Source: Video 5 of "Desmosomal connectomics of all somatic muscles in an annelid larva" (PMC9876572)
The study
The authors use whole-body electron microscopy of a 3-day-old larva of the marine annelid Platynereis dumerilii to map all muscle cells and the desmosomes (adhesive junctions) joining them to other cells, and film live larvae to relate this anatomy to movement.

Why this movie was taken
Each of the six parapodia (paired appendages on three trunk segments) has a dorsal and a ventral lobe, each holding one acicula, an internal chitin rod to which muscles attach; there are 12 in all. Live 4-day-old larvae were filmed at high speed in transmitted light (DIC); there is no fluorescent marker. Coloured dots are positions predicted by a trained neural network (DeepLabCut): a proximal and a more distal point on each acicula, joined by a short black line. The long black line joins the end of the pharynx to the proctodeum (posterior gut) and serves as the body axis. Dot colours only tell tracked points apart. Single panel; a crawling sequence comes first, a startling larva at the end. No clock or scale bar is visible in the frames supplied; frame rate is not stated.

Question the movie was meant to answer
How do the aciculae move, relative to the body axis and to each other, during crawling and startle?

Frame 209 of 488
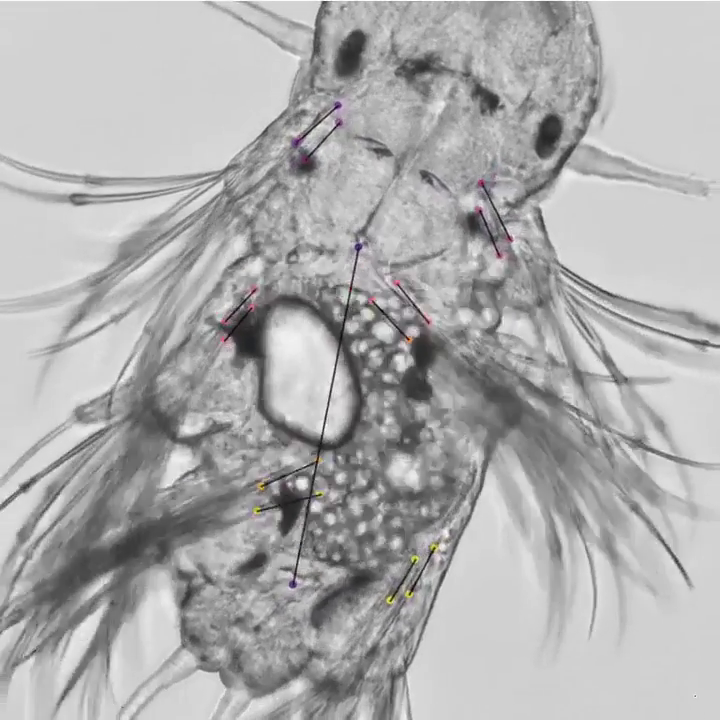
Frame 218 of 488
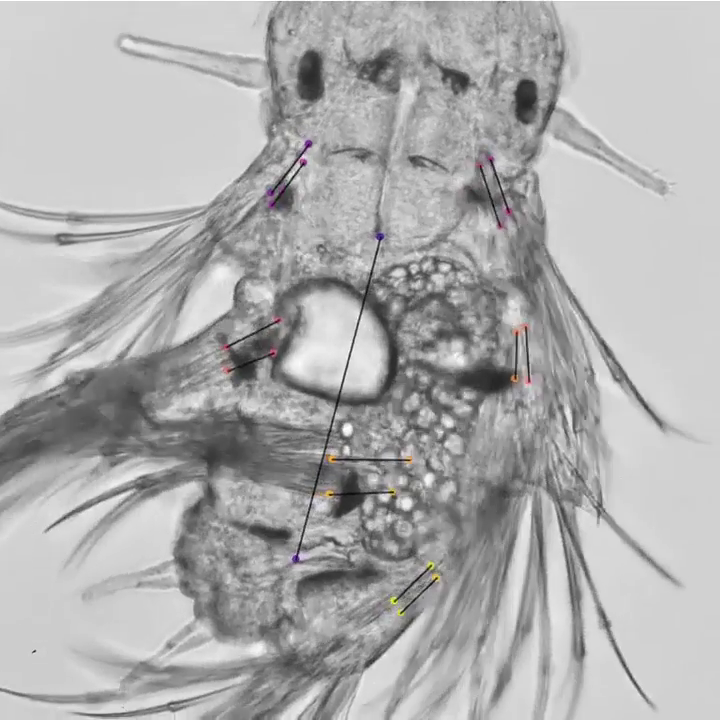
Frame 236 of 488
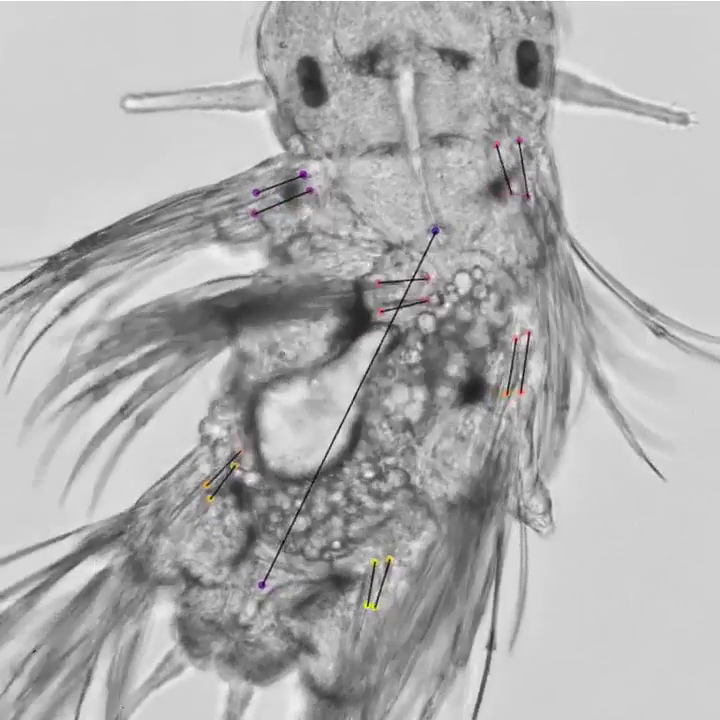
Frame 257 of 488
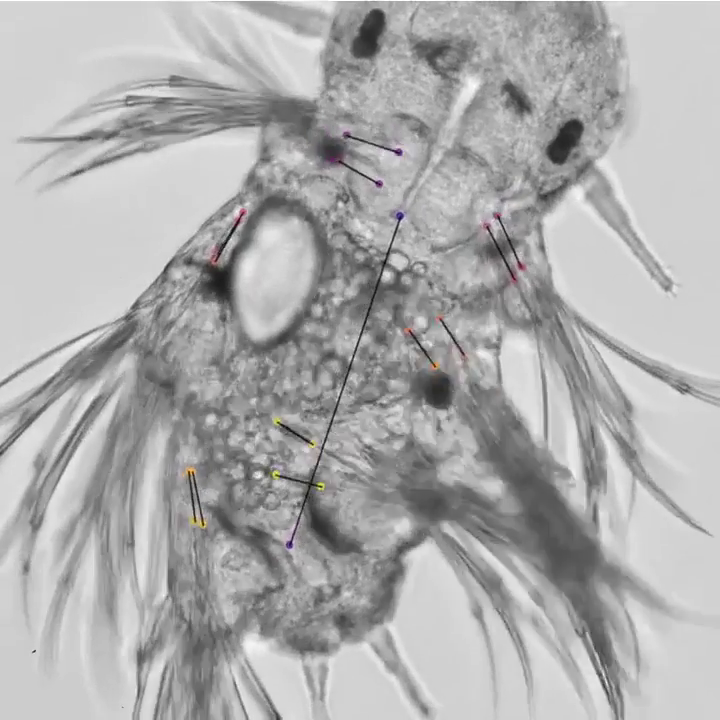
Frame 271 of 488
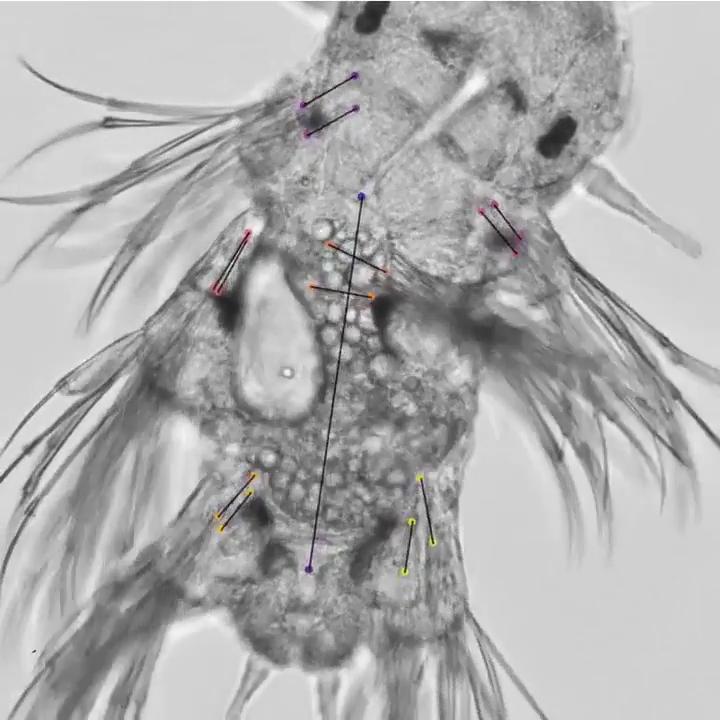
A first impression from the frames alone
One front limb appears to skip a step: a rear-to-front wave reaches the second segment but not the first. On the leading flank the front limb recovers in every cycle (about 167-181, 251, 334). The opposite front limb looks swept back in every sampled frame from 125 to 257, although the second limb behind it recovers near 209, so its own recovery was expected near 220-235. It first clearly retracts at 286-293, after the second limb has crossed the gut axis (271). The second limb's earlier recoveries (125, 209) look shallower in the sampled frames. This would be a propagation failure and contradicts my summary that each limb repeats every 65-90 frames. A guess is that deep retraction of one limb, or stronger drive to that segment, is needed to recruit the next; steering or gait start-up are alternatives.

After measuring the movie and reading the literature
A front limb nearly misses one crawling step
In one crawling worm larva, one of three expected steps of the right front limb was almost absent although the limb behind it had just stepped, and a full step followed in the next cycle; the cause is untested.

A crawling Platynereis larva draws the two rods of each limb inward and forward, then pushes out and sweeps back, and steps travel rear to front on each side. The first reader proposed that one right-side wave reached the middle limb near frame 209 but not the front limb.

What cannot be tested comes first. No other supplied movie shows crawling, so cause and generality are open: this is one larva, one limb, and three expected steps, of which one was a half-step, one nearly absent and one full.

The crawl is continuous. Because the head bends on the trunk, I measured the front limbs relative to the eyes. The left front limb stepped in three of three cycles, though its forward angle also varied. The right front limb made no full step between 195 and 276. At 283-293 it did, with both inner tips moving from 78 px to between 5 and 28 px of the head midline.

Two details change the story. At 225-233 one rod's tip moves from 72 to 46 px, its partner from 82 to 74, so the step may be weak rather than absent; but the drawn rod also shortens and recovers, so marker error is possible. In the preceding cycle, at 139-150, one rod retracts to 6 px while the other stays near 30 px and sweeps back. The limb was not held back from 125 to 257.

The proposed rule, that deep middle-limb retraction recruits the front limb, fits two cycles. The middle rod barely reaches the gut axis at 204-206 and crosses by about 40 px at 265-271. Yet its shallowest step, at 124, preceded the larger half-step. Front-limb posture differed then, so the rule is weakened, not excluded.

The paper states that the recording opens with a partial startle. The resulting left bend fades (mean -39, -15, -6 degrees). Post-startle steering or recovery is my leading inference, at about 45%. Against it, mean bend is unchanged in the cycle with the full step, peak right bend does not order the three steps, and bending may result from stepping.

Fig 7A plots the weak row: right sg1 is nearly blank through the first two crawl cycles, and Fig 7B shows the rods opening near 1.45 s. The passages read do not mention it. In fly larvae, rare aborted waves and anterior left-right asymmetry are known.

Verdict: one real, strongly reduced step, plotted but undiscussed, of a known kind. What is left as new is small: one clear one-rod half-step in a weakened wave.

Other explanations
1. Deep R2 retraction recruits R1 (about 20%). FOR: R2 +3 px then tiny R1 movement; -40 px then full step. AGAINST: the shallowest R2 step (about 17 px, frame 124) preceded a larger R1 half-step, so a strict rule fails in 1 of 3 cycles; R1's unfinished return from startle weakens that counterexample. Depth, bend and time since startle are confounded, n=3 cycles.
2. Random or immature failure of wave propagation (about 25%). FOR: a single event; failed waves occur in fly larvae. AGAINST: L1 stepped in 3 of 3 cycles, but 3 is too few to exclude chance.
3. Out-of-plane movement, coverslip contact or projection (about 7%). Not excluded in 2D.
4. Pure tracking artefact of the near-omission (about 3%). AGAINST: chaetal fan and rods in raw crops agree. For the small 225-233 twitch alone, marker error stays plausible.

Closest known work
Nearest opened: PMC9876572 itself: same recording, plotted, not described.
Nearest independent, opened in passages: PMC11965661, Drosophila larvae: aborted waves starting in A8 and advancing two segments are very rare in straight crawling; short anterior waves realign the front after sharp turns; left-right differences are largest in anterior segments. Same kind: failed forward waves and anterior asymmetry. Differs: limbless animal, no startle.
Left as new: one annelid-limb example, with one clear one-rod half-step.
Also opened in passages: PMC12387772, chaeMech cells may sense chaetal displacement in crawling, no gait data found there; PMC13641892, crawling ontogeny, no gait passage returned.
Search abstracts only: PMC6294549 (startle circuit), PMC13723402 (stick insect turning).
Six searches returned no annelid paper on a dropped parapodial step; classical nereid gait papers may lie outside this collection.

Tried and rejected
Dot-by-dot tracking failed or drifted for most limbs and was replaced by detecting the drawn rods. Gut-axis coordinates made R1 appear to cross the midline at 144-150 because the head bends, so an eye-based frame was used. Rejected: a complete skip (uncertain, since a small movement remains); a limb held back throughout 125-257; gait start-up as cause, since the paper labels the opening a startle; a strict R2-depth threshold; a fixed lag. Peak right bend alone also fails to predict R1: 8 deg preceded the half-step, 10 deg the near-miss.

